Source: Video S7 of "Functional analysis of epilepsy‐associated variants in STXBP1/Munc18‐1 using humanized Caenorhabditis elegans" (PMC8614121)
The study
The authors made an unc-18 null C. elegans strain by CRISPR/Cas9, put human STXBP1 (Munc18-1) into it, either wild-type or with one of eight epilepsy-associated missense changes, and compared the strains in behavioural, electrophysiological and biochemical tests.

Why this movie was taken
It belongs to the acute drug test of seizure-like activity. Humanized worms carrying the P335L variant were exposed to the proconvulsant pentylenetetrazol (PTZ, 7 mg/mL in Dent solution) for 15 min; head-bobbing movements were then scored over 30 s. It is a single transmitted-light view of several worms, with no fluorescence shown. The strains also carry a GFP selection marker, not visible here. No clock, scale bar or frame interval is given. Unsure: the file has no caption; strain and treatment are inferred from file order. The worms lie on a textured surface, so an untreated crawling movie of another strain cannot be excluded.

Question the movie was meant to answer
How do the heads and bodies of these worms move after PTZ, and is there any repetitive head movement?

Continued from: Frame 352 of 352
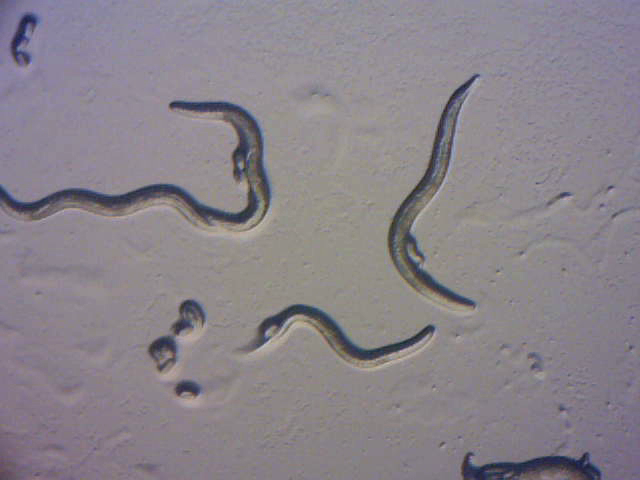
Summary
In *C. elegans*, acetylcholine contracts body-wall muscle while GABA relaxes the opposite side. STXBP1 supports the vesicle fusion that releases both. Head muscles have their own circuits, so a worm can swing its head without crawling.

That separation dominates this movie (timed by frame number only). The long worm's head swung from side to side almost throughout, about 15 times beyond 25 degrees. It backed up mainly at frames 57–78 and had almost stalled by frame 100. A slow forward wave then passed down its body from about frame 115 (its bend reached over a third of the way back by frame 250), and another followed after frame 276; together they carried it forward by roughly a tenth of its length. The coiled worm passed a bend tailward by frame 212, and by frame 256 its whole body moved forward. This crawl faded by frame 307, as bends slipped backward. The hooked neighbour backed slightly (frames 150–188), then inched forward at the end. The upper worm made mostly single neck turns, ending in a sharp one at frame 352. None of these four adults was fully paralysed; another, partly out of view, changed posture slowly.

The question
The movie answers partly. It describes the movement, but cannot show that PTZ caused it. Repetitive head movement is present in the long worm: its swings come 9 to 32 frames apart until about frame 243, then less often, without a steady period. They are sideways bends, whereas the PTZ bob in earlier work is extension and retraction along the body axis, with a paralysed rear in *unc-49* mutants (PMC6200019). No clear axial bobbing is seen, and the other worms do not share a rhythm.

Travel is weak. In two other movies of this study with a similar view (files s004 and s005, strains not labelled here), an adult crawls about 0.8 to 1 body length within 130 to 190 frames; the long worm here moves about a tenth of its length in over 200. Frame intervals are unknown, so speeds cannot be compared. The shared surface with several adults and larvae resembles those movies rather than single-worm drop treatment, making an untreated crawling movie a serious alternative. Neither a bobbing rate nor an effect of PTZ or P335L can be established.

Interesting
1. The coiled worm bent its front repeatedly before its rear joined in (frames 212–256). Posterior motor neurons may need stronger drive when transmitter release is weak. I am confident of the delay, not its cause. Calcium imaging of B-type neurons and muscle, in wild-type and P335L worms with and without PTZ, could test this.

2. The coiled worm's midbody crest slid tailward over the surface (frames 262–322) by about an eighth of an adult's length, faster once its advance faded. Weak force or poor grip could both explain it. I am fairly sure of the slip. Measuring wave speed against travel on agar of different stiffness, with wild-type STXBP1 controls, would separate them.

3. Small bodies lie against the upper and long worms. On the long worm, their position shifts from about 16% to 30% of the way from head to tail, so they are not fixed parts of the body such as everted vulval tissue. Eggs, larvae or debris pressed against it remain possible. High-magnification imaging would identify them and show whether egg laying is affected.

